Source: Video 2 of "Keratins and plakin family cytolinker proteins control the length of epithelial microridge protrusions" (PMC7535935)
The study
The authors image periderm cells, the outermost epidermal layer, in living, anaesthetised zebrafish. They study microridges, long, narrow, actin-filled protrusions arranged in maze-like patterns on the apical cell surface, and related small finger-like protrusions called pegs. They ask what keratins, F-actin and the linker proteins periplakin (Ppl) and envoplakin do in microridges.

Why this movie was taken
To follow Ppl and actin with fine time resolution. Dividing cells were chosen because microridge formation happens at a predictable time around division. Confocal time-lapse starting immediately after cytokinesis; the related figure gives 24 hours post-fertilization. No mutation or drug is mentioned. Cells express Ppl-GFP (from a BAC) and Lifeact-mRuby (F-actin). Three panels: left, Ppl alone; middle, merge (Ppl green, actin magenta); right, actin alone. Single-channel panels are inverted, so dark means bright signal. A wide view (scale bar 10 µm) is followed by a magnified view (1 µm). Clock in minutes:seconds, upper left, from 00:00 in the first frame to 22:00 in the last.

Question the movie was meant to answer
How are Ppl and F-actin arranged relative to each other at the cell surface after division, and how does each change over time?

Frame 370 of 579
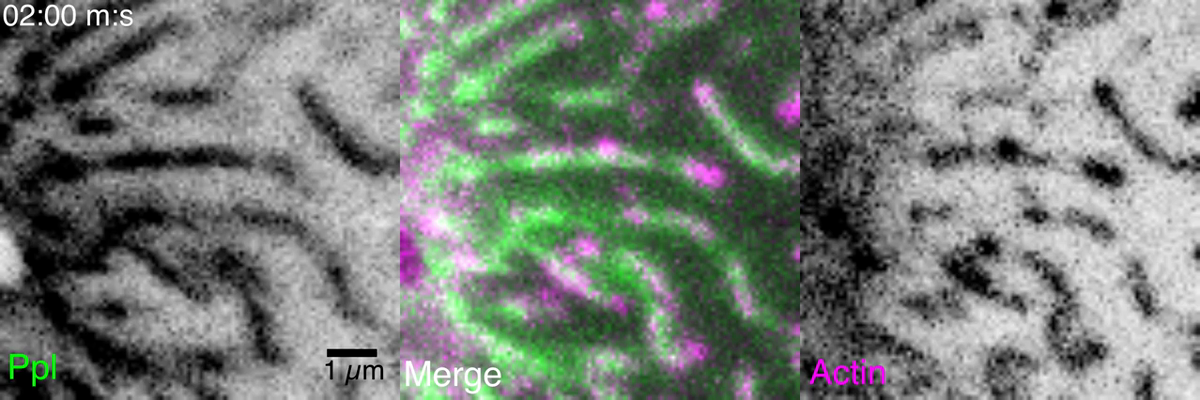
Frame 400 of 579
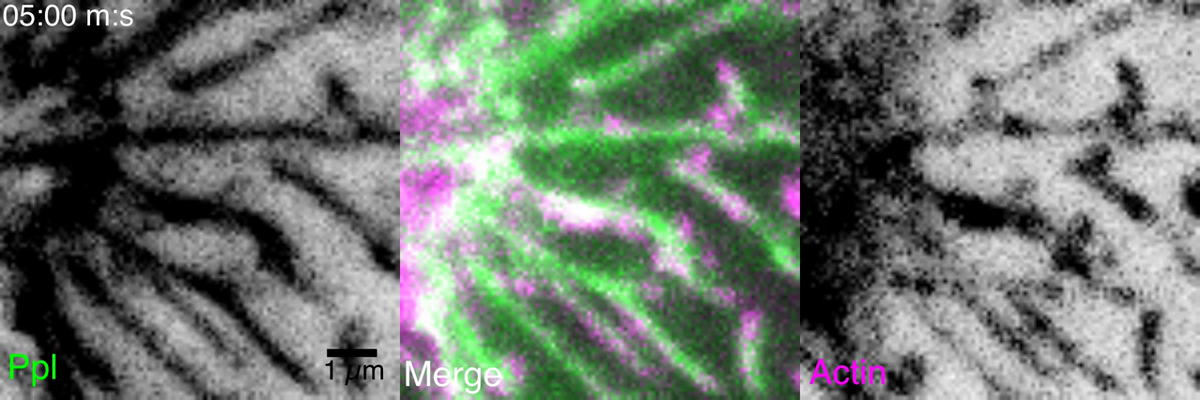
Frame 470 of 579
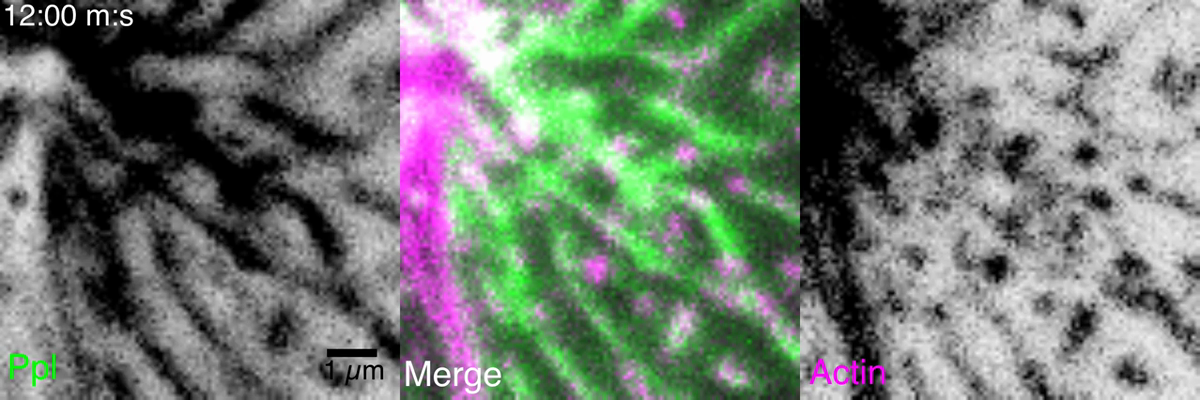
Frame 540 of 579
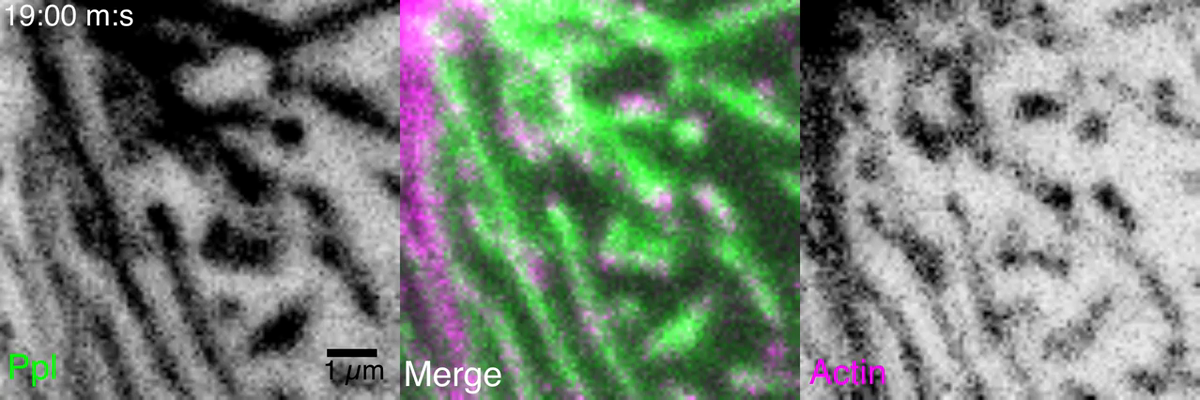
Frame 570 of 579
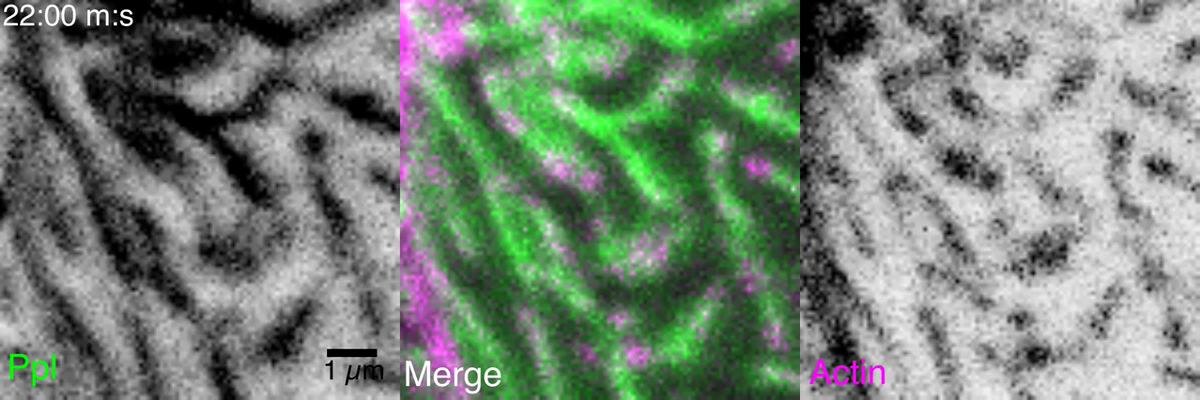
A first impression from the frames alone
Crowding thickens periplakin strands, but actin on them does not rise with it. Seen: as cortex gathers at the division site, Ppl strands become thick and dense. Apart from a transient thick rod (frames 380-400), actin on them turns to thin lines and dots, and several dense strands carry little actin from about 07:00. Farther out, most Ppl paths still carry actin. Inference: passive crowding should concentrate both partners, so actin is probably lost selectively or drawn into the focus, leaving Ppl (perhaps with keratin) as a compressed remnant. Compression could be a physical signal that uncouples a ridge's actin from its plakin layer. Limits: Ppl saturates near the focus, Lifeact is noisy, and thin filaments could be missed.

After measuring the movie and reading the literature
Periplakin gain after division is not local crowding
In the one dividing fish skin cell filmed, the linker protein periplakin brightened about 1.7-fold on surface ridges across both daughter cells while actin on most of those ridges did not keep pace, and squeezing of the surface beside the division site does not explain it.

Dividing periderm cells lose their microridges and rebuild them within minutes. The first reader saw periplakin (Ppl) strands near the actin focus thicken while actin on them did not, and proposed that crowding strips actin from the plakin layer. The causal tests that would settle this (myosin inhibition, a keratin or second actin reporter, more divisions) cannot be run here, and the strain test that can be run came out against the idea.

In 2 of 2 daughters of the one division, Ppl and actin do part near the site. At 6-10 um, Ppl on ridges gains 1.7- and 1.9-fold while actin ends at 0.85 and 0.98; in 3 of 3 neighbours Ppl stays at 0.90-1.07 and actin falls to 0.83-0.87, a guide to bleaching.

But the Ppl gain is not local: ridges beyond 10 um gain 1.7-fold in both daughters. Ridges near the furrow were already brighter at 00:00, although that lead grew somewhat, so a local share remains possible. Far actin stays flat to falling in the left daughter but rises 1.3-fold in the right.

Two other parts fail. Unsaturated strands keep their width; the zoom clips Ppl, making strands look fat. Strands are not lastingly empty of actin: a few zoom segments are poor at 12-14 min only, and the wide-view measure, which does find empties at 00:00, shows no late rise.

Compression is strong only within 6 um of the focus; at 6-10 um it is slight and over by 03:00. Patch by patch it barely predicts ridge Ppl, and its relation to ridge actin is weakly positive, not negative. Tracking is least certain in the first minutes.

A residue remains. Near actin first rises in 3 of 4 rings, then at 6-10 um falls to 0.75 and 0.76 against 0.84 and 0.93 farther out. This holds in 5 of 5 analysis settings and in tracked patches. Yet 26% and 19% of far discs fall as much, and the tracked inner right ring does not fall at all. I would not build on it from one division.

The most likely account (inference) is Ppl assembling across both daughters, in line with the authors' template idea. Their Figure 3G shows minutes 0-4 of one strand; I found no ratio over time. Lam 2015 describes the same cycle in actin alone. What is left as new is a measured extension to 22 min, plus a weak lead.

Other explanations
1. First reader: compression uncouples actin from Ppl. About 8%. Its key test, strain against per-ridge change, was run and came out against it: compression versus ridge Ppl rho 0.02 to 0.22, versus ridge actin +0.07 to +0.17 (it predicts negative). Area ratio 2-6 um from the focus is 0.41 left and 0.67 right from 01:00, but 0.86-0.88 at 6-10 um and about 1.05 from 03:00, when the split there continues. Limit: flow is less certain in the first minutes, and the inner zone, where compression is real, is clipped.

2. Passive crowding of both partners. About 12% as main cause. For: mean Ppl and mean actin both track compression weakly (rho 0.33-0.47 and 0.19-0.48); inner-left actin rises x1.55 early. Against: Ppl gains equally where nothing is compressed.

3. Selective late loss of actin from division-site ridges. About 15%. For: both daughters, 5 of 5 settings, tracked patches. Against: a fifth to a quarter of far discs fall as much; inner right ring does not fall.

4. Bleaching. Explains most of the decline (neighbours x0.83-0.87), not all of the late near fall.

5. Saturation and haze. Explain the zoom's thick look, not the wide-view ratios with such pixels removed.

6. Keratin-backed remnant. About 5%, untested: no keratin reporter, and the source places keratins in microridges only later.

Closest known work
Nearest: PMC7535935 (opened: passages, Figures 2, 3, 3-S1). Same: this movie, Ppl running ahead of actin after cytokinesis; and a ridge component (keratin) outlasting actin under CK666. Left as new: numbers over 22 min showing the Ppl gain in both daughters at all distances, and a weak late actin fall near the site.
PMC4309568 (Lam 2015, opened, passages): ridges dissolve before division and re-form from dots; actin only, no Ppl.
PMC10238495 (opened, passages): actin microridge segmentation; plakins only cited in the passages returned.
PMC6704121 (opened, passages): keratin filaments enter microridges, 48 hpf; no division in the passages returned.
van Loon 2020 and 2021 on myosin contraction and microridges: seen only as citations, not retrieved, so not checked.

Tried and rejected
Zoom intensities rejected for ratios because of clipping. First skeleton run failed on a library argument; focus set by hand for the first 3 min. Segment actin/Ppl ratios fall with time in the left daughter and slightly in right far, with wide near intervals and no clear right near trend, so block averages were used. Strain test gave little relation. Far-disc null and tracked patches weakened the late-actin-loss reading, which I therefore dropped from the title. Videos 3 and 4 show only actin in non-dividing cells.

